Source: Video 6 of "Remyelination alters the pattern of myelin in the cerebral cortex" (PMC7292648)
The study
The authors use in vivo two-photon imaging through a cranial window over the somatosensory cortex of adult mice. They feed cuprizone, a copper chelator that damages oligodendrocytes, for 3 weeks, return the mice to normal food, and follow the same oligodendrocytes and myelin sheaths over weeks.

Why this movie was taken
It belongs to the tracing of individual sheaths in one cuprizone-fed Mobp-EGFP mouse. White is EGFP, made by oligodendrocytes and filling their cell bodies, processes and sheaths. Green is not fluorescence: it is a computer-drawn tracing of one chosen set of sheaths (called "new sheaths" on the opening card), laid over the images at each time point. One 100 x 100 x 100 µm volume in the top 100 µm of cortex is shown at baseline, 3 days of recovery and 5 weeks of recovery. Within each time point the movie steps down from the pial surface in 1 µm steps, so successive frames are depths, not times; depth is printed top left. Scale bar 15 µm.

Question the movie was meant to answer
At each time point, does EGFP signal lie under the green tracings or not?

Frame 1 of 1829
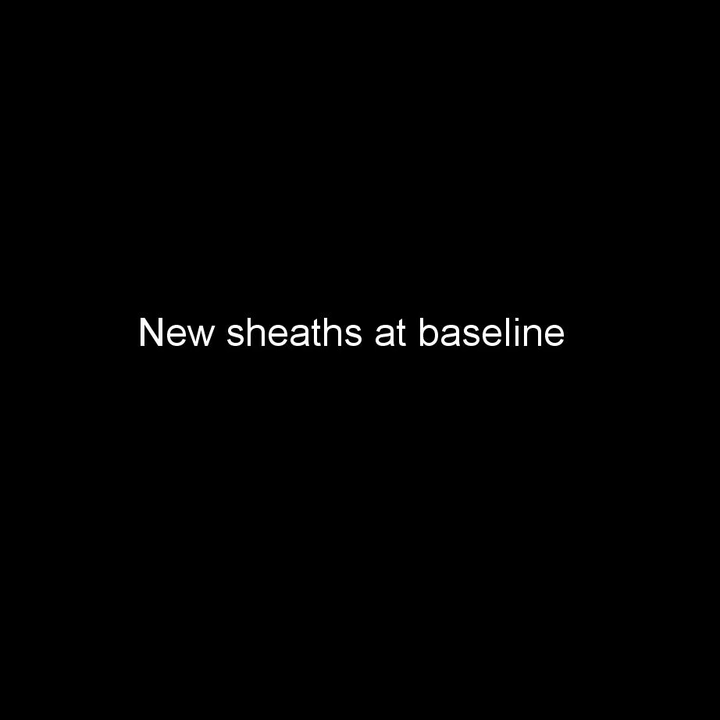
Oligodendrocytes in the upper layers of mouse somatosensory cortex each send out fine processes that end in myelin sheaths, wraps of compacted membrane around separate stretches of axon. Sheaths speed conduction and help supply the axon with fuel. In this region myelin is known to be patchy: many axons are wrapped only along part of their length, so where a sheath sits is a property of the circuit. Mature oligodendrocytes are long-lived but vulnerable to cuprizone, whereas their precursors largely survive, and in other work they divide and differentiate into replacement cells once the drug is withdrawn.

In this mouse the Mobp promoter drives EGFP in oligodendrocytes, so signal along a tracing reports a sheath there, while axons and precursors stay unseen. The experiment asks whether sheaths called "new" occupy places that were myelinated before the injury or axon stretches that were bare; a tracing laid over baseline tissue marks a place, not proof of a sheath.

The frame is only the card "New sheaths at baseline", so no tissue is visible yet. The coming stack should show the cortex before cuprizone, presumably with its original oligodendrocytes intact, but nothing here shows that yet.

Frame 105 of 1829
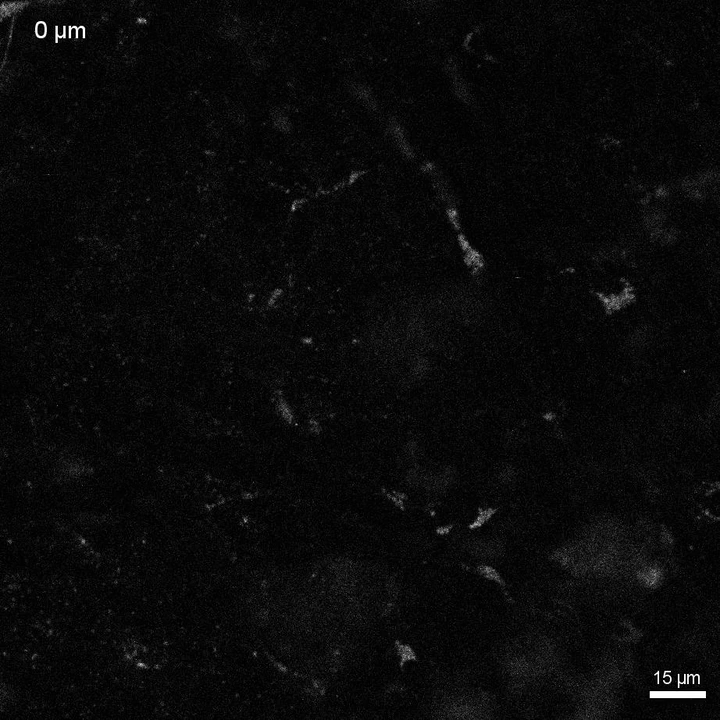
At the pial surface, before cuprizone, the cortex shows almost no myelin: the section at 0 µm contains no oligodendrocyte cell body and no clear run of smooth, tube-like sheaths. That fits the anatomy, because this plane lies in or just beneath the meninges and the glia limitans, the astrocyte endfoot layer that caps the brain, where there are few axons to wrap. Myelinated axons in layer 1 are known to start just below.

The scattered, irregular patches, some stubby and one elongated with a swollen end, are probably autofluorescent meningeal or perivascular cells such as macrophages, although dim, obliquely cut oligodendrocyte processes cannot be excluded. Their ragged outlines argue against compact sheaths.

No tracing crosses this depth, so the surface cannot say whether the sites of the "new" sheaths were bare or already myelinated at baseline. The sparse signal reflects depth, not myelin loss.

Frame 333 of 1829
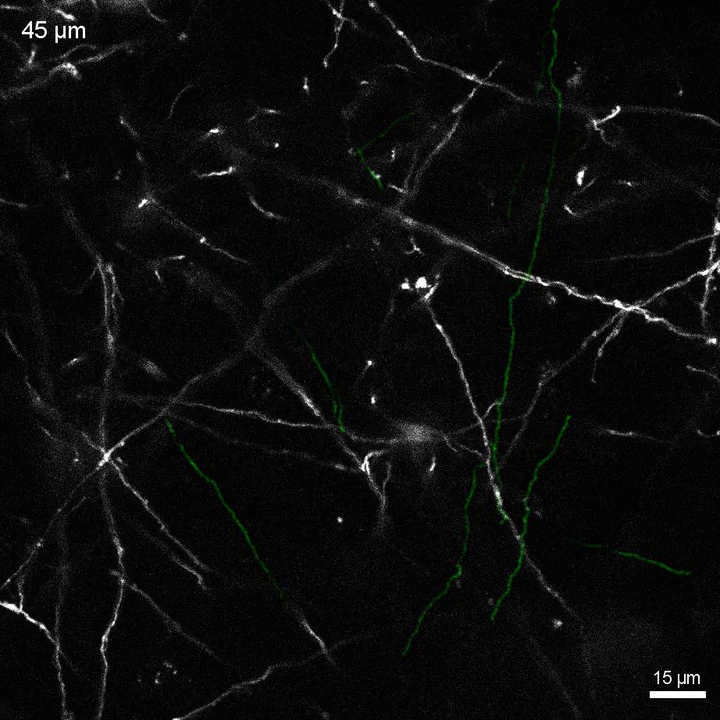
Before cuprizone, layer 1 already holds mature oligodendrocytes and an incomplete myelin network, as its patchy anatomy predicts. Stepping down through depth, not time, EGFP fills two bright cell bodies at about 22 to 30 µm, with branching processes; a third, dimmer one appears to lie near the 45 µm plane. Long, smooth sheaths run in many directions around them, probably on separate axons, and the short bright spots are probably sheaths or processes cut steeply.

Most tracings that enter these planes pass through dark gaps and only cross EGFP sheaths at an angle, so the later "new" sheaths seem largely to occupy sites that carried no sheath at baseline. Unwrapped axon stretches are the likely occupants, though axons are unlabelled. One tracing meets an EGFP sheath over a short stretch at 45 µm, and another ends close to the line of one. These could be crossings, neighbouring sheaths on the same axon, or partial overlap, and the drawn line may hide dim signal.

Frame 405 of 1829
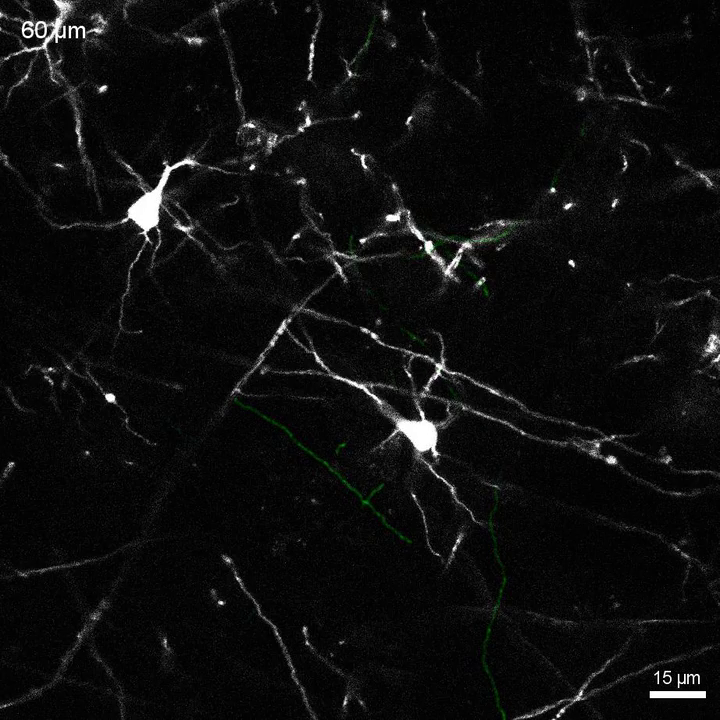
Before cuprizone, layer 1 holds further oligodendrocytes at 48 to 60 µm, each still supporting a working arbor. The dim cell at 45 µm is confirmed: deeper planes cut through its EGFP-filled body, about 10 µm wide, and another body comes fully into section by 57 to 60 µm. Both send out fine, branching processes. Some of the central cell's can be followed toward longer, smoother lines that are probably its sheaths, since one oligodendrocyte typically wraps many axons.

Myelin-free territory persists between these arbors, and the lower tracings still run mostly through it, crossing EGFP only briefly. Elsewhere the separation is less clean. One tracing runs beside a process or sheath near the central cell at 48 to 52 µm, another skirts bright branches at 52 to 57 µm, and a third picks up where an EGFP line ends at about 55 µm. That last site could be the next bare stretch of the same axon, but a process tip or chance alignment would look similar.

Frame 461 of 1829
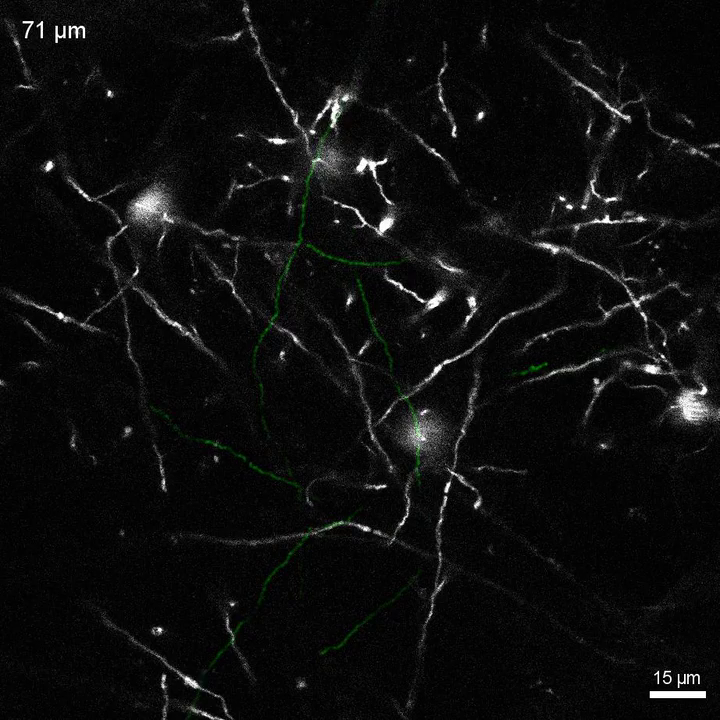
Deeper in the uninjured cortex, another oligodendrocyte comes into section while its neighbours pass out. The two cell bodies that were sharp at 60 µm blur away by 71 µm, which reflects depth, not cell loss. A body at one side sharpens from about 69 µm, with branches fanning around it, making five so far, and a faint glow higher in the field probably marks a sixth cell just below. Long, smooth sheaths brighten between these arbors, so this level looks more myelinated than the planes above.

The tracings still run mainly through gaps, but not always. The long one follows a bright EGFP line closely at about 64 to 67 µm, where roughly a third of its length carries signal, well above the tissue beside it, then continues through mostly unlabelled tissue. That could be a previously myelinated stretch or a neighbouring process. A short one lies beside a nearly parallel sheath, and a lower one meets a sheath near 71 µm. Where a tracing crosses the fading central soma, out-of-focus glow prevents reading a sheath there.

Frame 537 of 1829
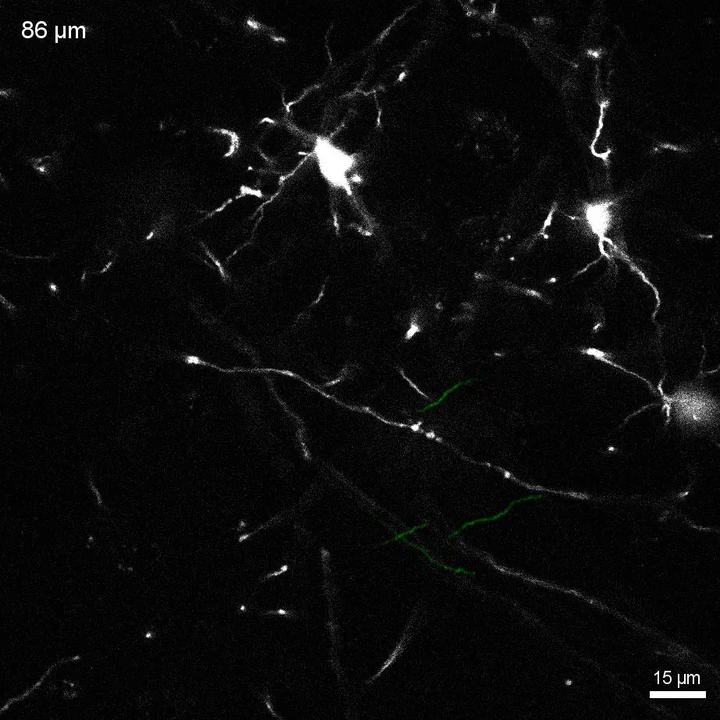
The uninjured cortex holds more oligodendrocytes at 71 to 86 µm, still read as depth, not time. The faint glow at 71 µm is confirmed as a sixth cell: its body sharpens by 76 to 78 µm, with stout processes radiating from it. A seventh soma comes into section beyond it by 84 to 86 µm, as the cell at the side blurs out. Several long sheaths run roughly parallel at 76 to 81 µm, probably on axons sharing a course, then leave the plane; one long sheath dominates at 86 µm.

The tracings meet more EGFP here. The short one seen beside a sheath at 71 µm lengthens and, at 76 to 78 µm, EGFP shows along part of it, so this site may have been partly myelinated at baseline; a closely apposed sheath is the alternative. Others run beside or across the parallel sheaths. By 86 µm only short pieces remain, mostly over dark tissue, one crossing a dim sheath.

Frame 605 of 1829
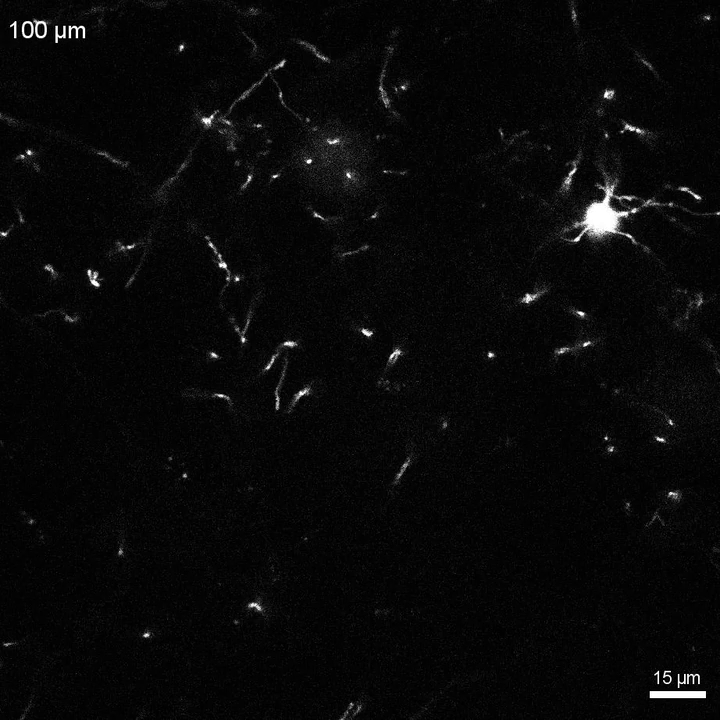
At the bottom of the uninjured volume, one oligodendrocyte still supports a full arbor while its neighbour passes out of section. The seventh cell stays sharp from 88 to 100 µm, its EGFP-filled body now ringed by radiating processes; the sixth fades to a glow by 95 to 100 µm, through depth rather than loss. The long sheath has left the plane by about 91 µm, and EGFP breaks into short pieces, probably sheaths and processes cut steeply. Much of the lower field is almost empty, and because the soma stays bright, weak signal at depth is unlikely to explain all of this.

One tracing touches the long sheath at 86 to 88 µm, as a crossing or a shared axon would. Its deeper continuation runs over dark tissue until it disappears by 100 µm. Across the whole baseline stack EGFP covers only about 5% of the traced length, the same as in tissue just beside the tracings, so most contacts are what chance crossings would give and most "new" sites were unmyelinated. Local partial overlaps at 64 to 67 and 76 to 78 µm remain exceptions.

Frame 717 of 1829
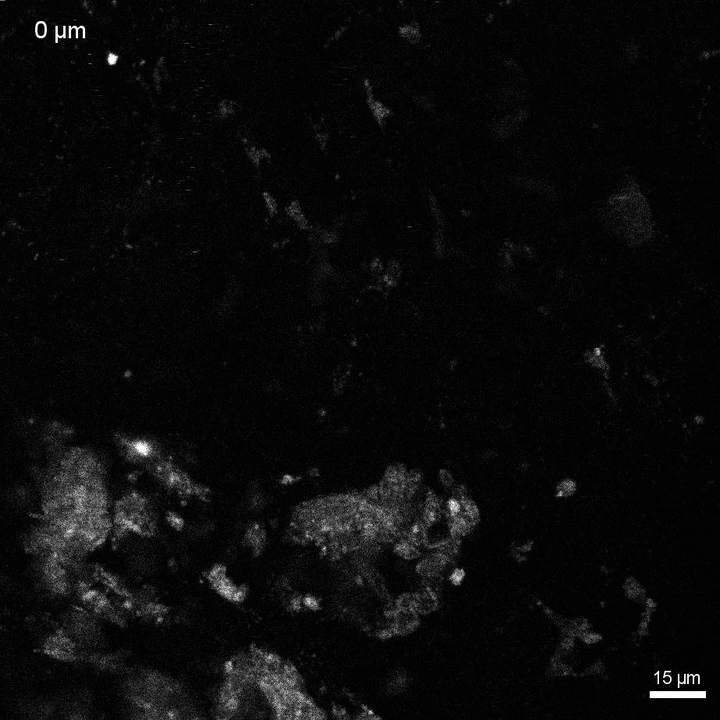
The cortex has now gone through 3 weeks of cuprizone and 3 days of normal food, a point the card calls peak demyelination. In other work, poisoned oligodendrocytes die over weeks and their sheaths break down slowly, so loss can continue after the drug stops, while precursors may already be starting to differentiate. None of that can be judged yet, because the stack has restarted at the pial surface. The missing oligodendrocytes and sheaths here match the baseline surface, and the contrast with 100 µm is one of depth.

The surface tissue itself looks different: beside the ragged patches of the kind seen before, broad, grainy, lobed masses up to about 50 µm across occupy one side. They are probably autofluorescent meningeal tissue or clustered macrophages, though a slightly shifted or tilted plane could expose more of it. Myelin debris is less likely where there was little myelin to lose. No tracing reaches this plane.

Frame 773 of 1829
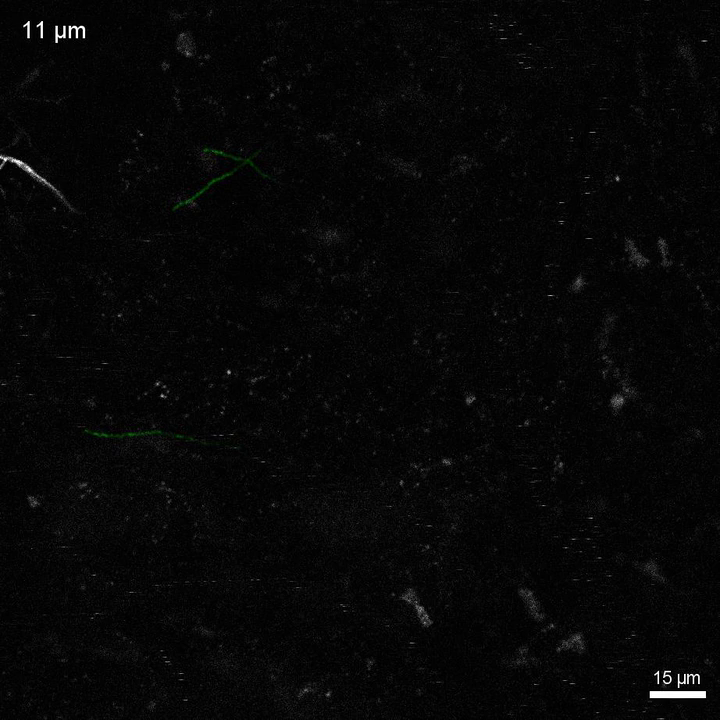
At 3 days of recovery, uppermost layer 1 still holds at least one substantial myelin sheath. A bright, smooth EGFP process curves in from one edge at 10 to 11 µm, with a second strand meeting it there. Its continuous outline suggests intact membrane rather than debris, but a sheath that survived cuprizone and an early replacement would look alike in this plane.

The first tracings appear here, two crossing near that sheath and one lower down, and all run over tissue with no clear EGFP beneath them. These sites therefore seem unmyelinated now, though the drawn lines could hide faint signal. That alone does not show loss, since most "new" sites looked bare at baseline too.

The broad surface masses blur out within about 7 µm, which supports meningeal tissue rather than damaged myelin. The fine specks appearing below them could be autofluorescent granules, myelin fragments or noise; nothing here separates these.

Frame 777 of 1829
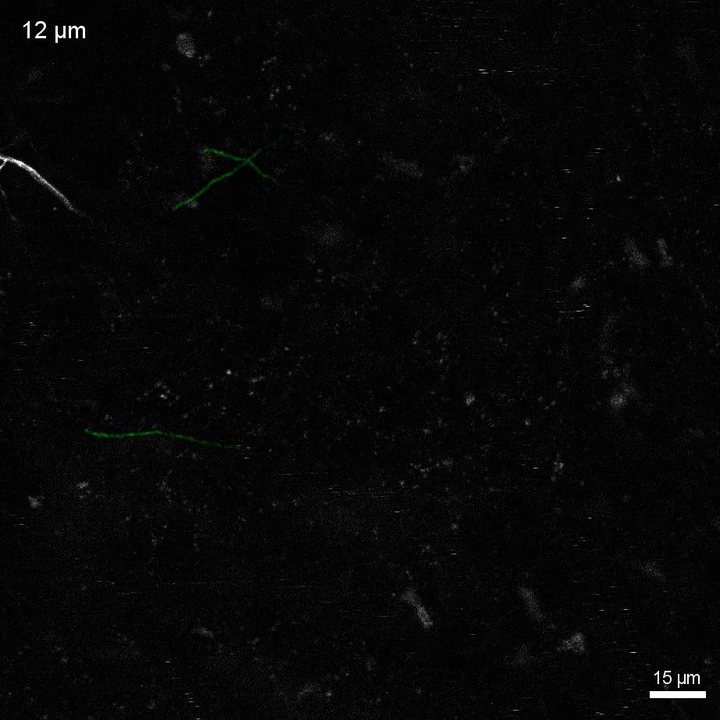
One micrometre deeper, the tissue at 3 days of recovery reads much the same: a single bright sheath still runs in from the edge, and no oligodendrocyte cell body has come into section. The sheath stays smooth and unbroken, with no beading or swelling that would suggest it is breaking down. The second strand still joins it at a sharp angle, with another faint, thin strand nearby. This could be the slender process that links an oligodendrocyte to its sheath, though two crossing sheaths would look similar. The sheath's inner end fades into a faint continuation, so it probably tilts out of the plane rather than stopping there.

The three tracings still follow no EGFP line. Dim, rounded patches lie beside the ends of the two crossing ones, but they do not extend along the paths as a sheath would, so they are more likely autofluorescence or out-of-focus signal.

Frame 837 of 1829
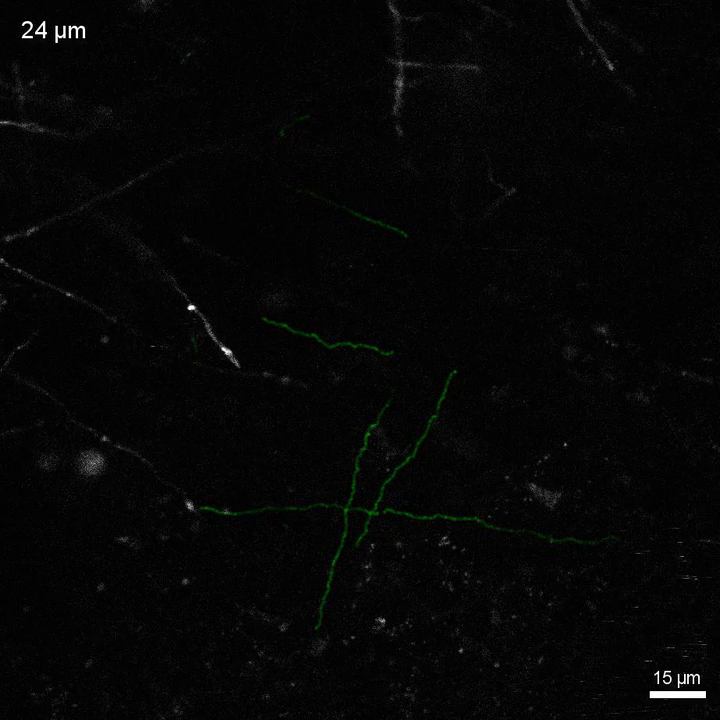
Upper layer 1 still holds a sparse set of myelin sheaths at 3 days of recovery, some with signs of strain. The bright sheath from the edge slants steadily down from 12 to 24 µm, confirming that it tilted out of plane. Part of its upper stretch runs along the course of a baseline sheath, so it may be a survivor, although a replacement on the same axon would look alike. Its deeper stretch carries bright beads and a swollen tip, which could be a sheath breaking down, or normal cytoplasm-filled swellings and a paranodal end. More long EGFP lines come in by 24 µm, one crossed at a right angle. No soma with radiating processes has appeared, only a smooth, round body about 7 µm wide. It lies some 6 µm to the side of a baseline oligodendrocyte body, so it is perhaps that cell, shrunken and displaced, or an autofluorescent cell.

Most tracings still cross tissue without a sheath. The exception is the long one, which begins at a bright swelling where a thin, beaded EGFP strand ends. Its site could be the bare stretch next to a surviving sheath on the same axon, though chance alignment remains possible.

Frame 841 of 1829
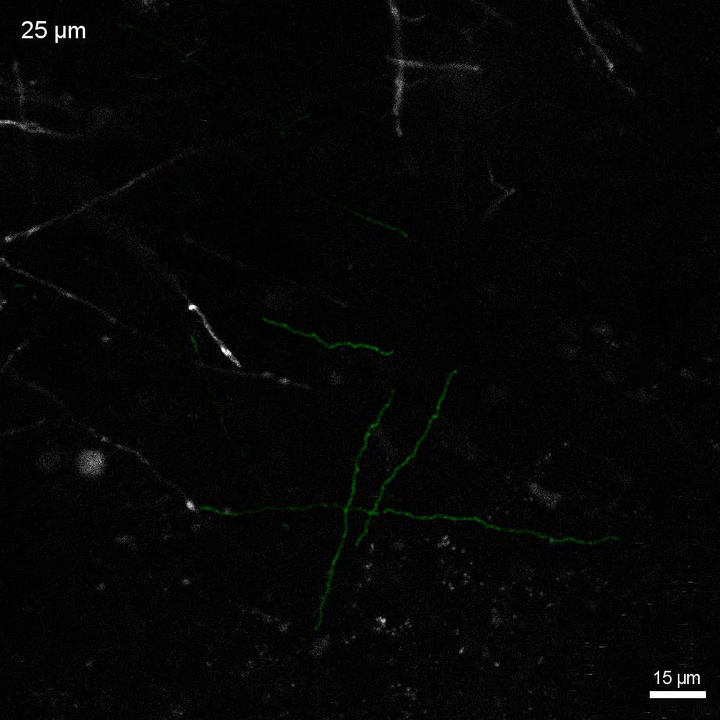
At 3 days of recovery, this part of layer 1 still keeps scattered sheaths but shows no recognisable oligodendrocyte body. One micrometre deeper the picture is nearly the same, so this is the same tissue cut again, not a response. Two bright cell bodies lay at about 22 to 30 µm before cuprizone, so their absence here fits oligodendrocyte loss; a small depth offset between sessions remains possible until deeper planes are seen. The round body still sends out no processes.

The beaded sheath keeps its swellings in both planes, so they are real local enlargements, although that does not separate breakdown from normal cytoplasmic pockets. The thin strand still ends in a swelling 2 to 3 µm short of the long tracing. A small gap would suit neighbouring sheaths separated by a node, but the axon is unseen. Beyond it, only an isolated spot touches the tracing, with no continuous EGFP, so this site probably carries no sheath now.

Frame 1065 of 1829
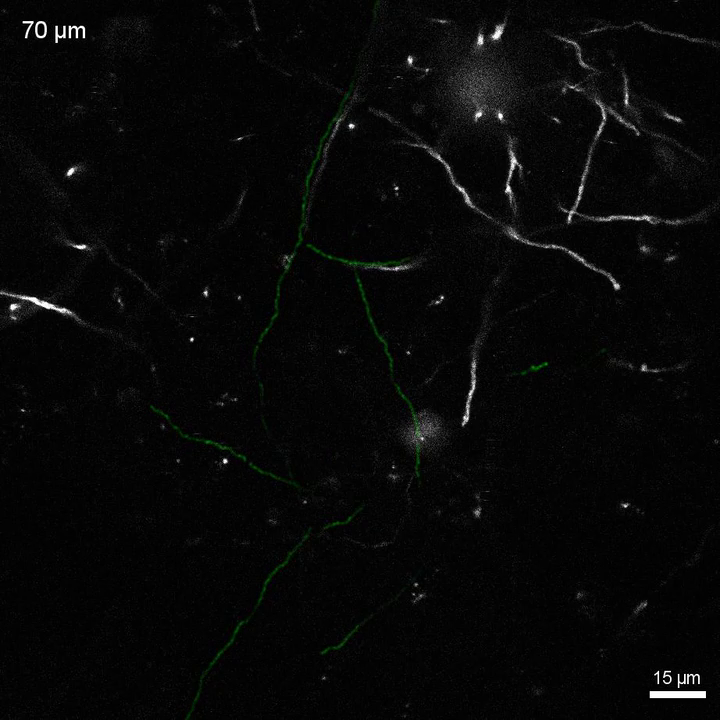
At 3 days of recovery, demyelination is severe but replacement has already begun: one oligodendrocyte supports a full arbor while tissue around it is largely stripped. Stepping down from 25 to 70 µm, its large soma is brightest at 47 to 54 µm, with stout processes, some reaching long sheaths, before it fades with depth. No body lay at this place or depth at baseline, so it is not an original survivor in place. It is most likely a cell newly made during cuprizone or the first days after; in other work, loss and formation overlap in early recovery (PMC12784134).

Several tracings now carry EGFP near this cell. At 40 µm one follows a sheath that a process from the soma reaches, then continues past its end over dark tissue; another overlies a curved segment in its arbor at 54 µm. EGFP covers about half of each traced segment, far more than beside it, so some "new" sheaths are already present. Most other tracings, lower in the field, still lack EGFP.

Two small, round bodies lack full arbors. The upper one stays process-free; the deeper one, at 54 to 62 µm, keeps one beaded stump. The deeper sits within about 2 µm of the central baseline cell, its body narrowed from about 10 to 7 µm, so it is probably that cell, badly damaged. Whether it will die cannot be told here. The scattered specks may include myelin debris.

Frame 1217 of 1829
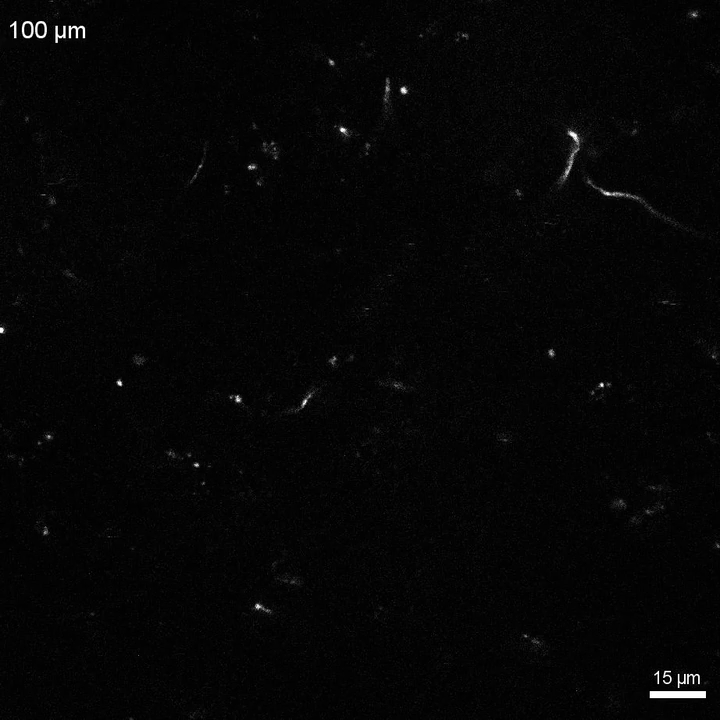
The deeper cortex is now almost stripped of oligodendrocytes: from 71 to 100 µm, where three somata came into section at baseline, none does at 3 days of recovery. A small depth offset could hide one cell, but hardly all of them, so most have probably died. Short sheath pieces remain sharp at 100 µm, so weak signal at depth is not the whole explanation. Scattered specks may be myelin debris or autofluorescence.

The one cell with a full arbor fades by about 85 µm, but smooth sheaths near it reach down to 80 µm, some with blunt ends, as where a sheath meets a node or bare axon.

The tracings divide again. Two near that cell have EGFP closely alongside at 70 to 74 µm; others cross dark tissue. At about 80 µm dim, beaded strands accompany two lower tracings. The longer strand continues well beyond its tracing and runs along the course of a long baseline sheath. That makes it more likely a thinned, damaged remnant of old myelin than the first stage of a new sheath, although early rewrapping of the same axon would look similar.

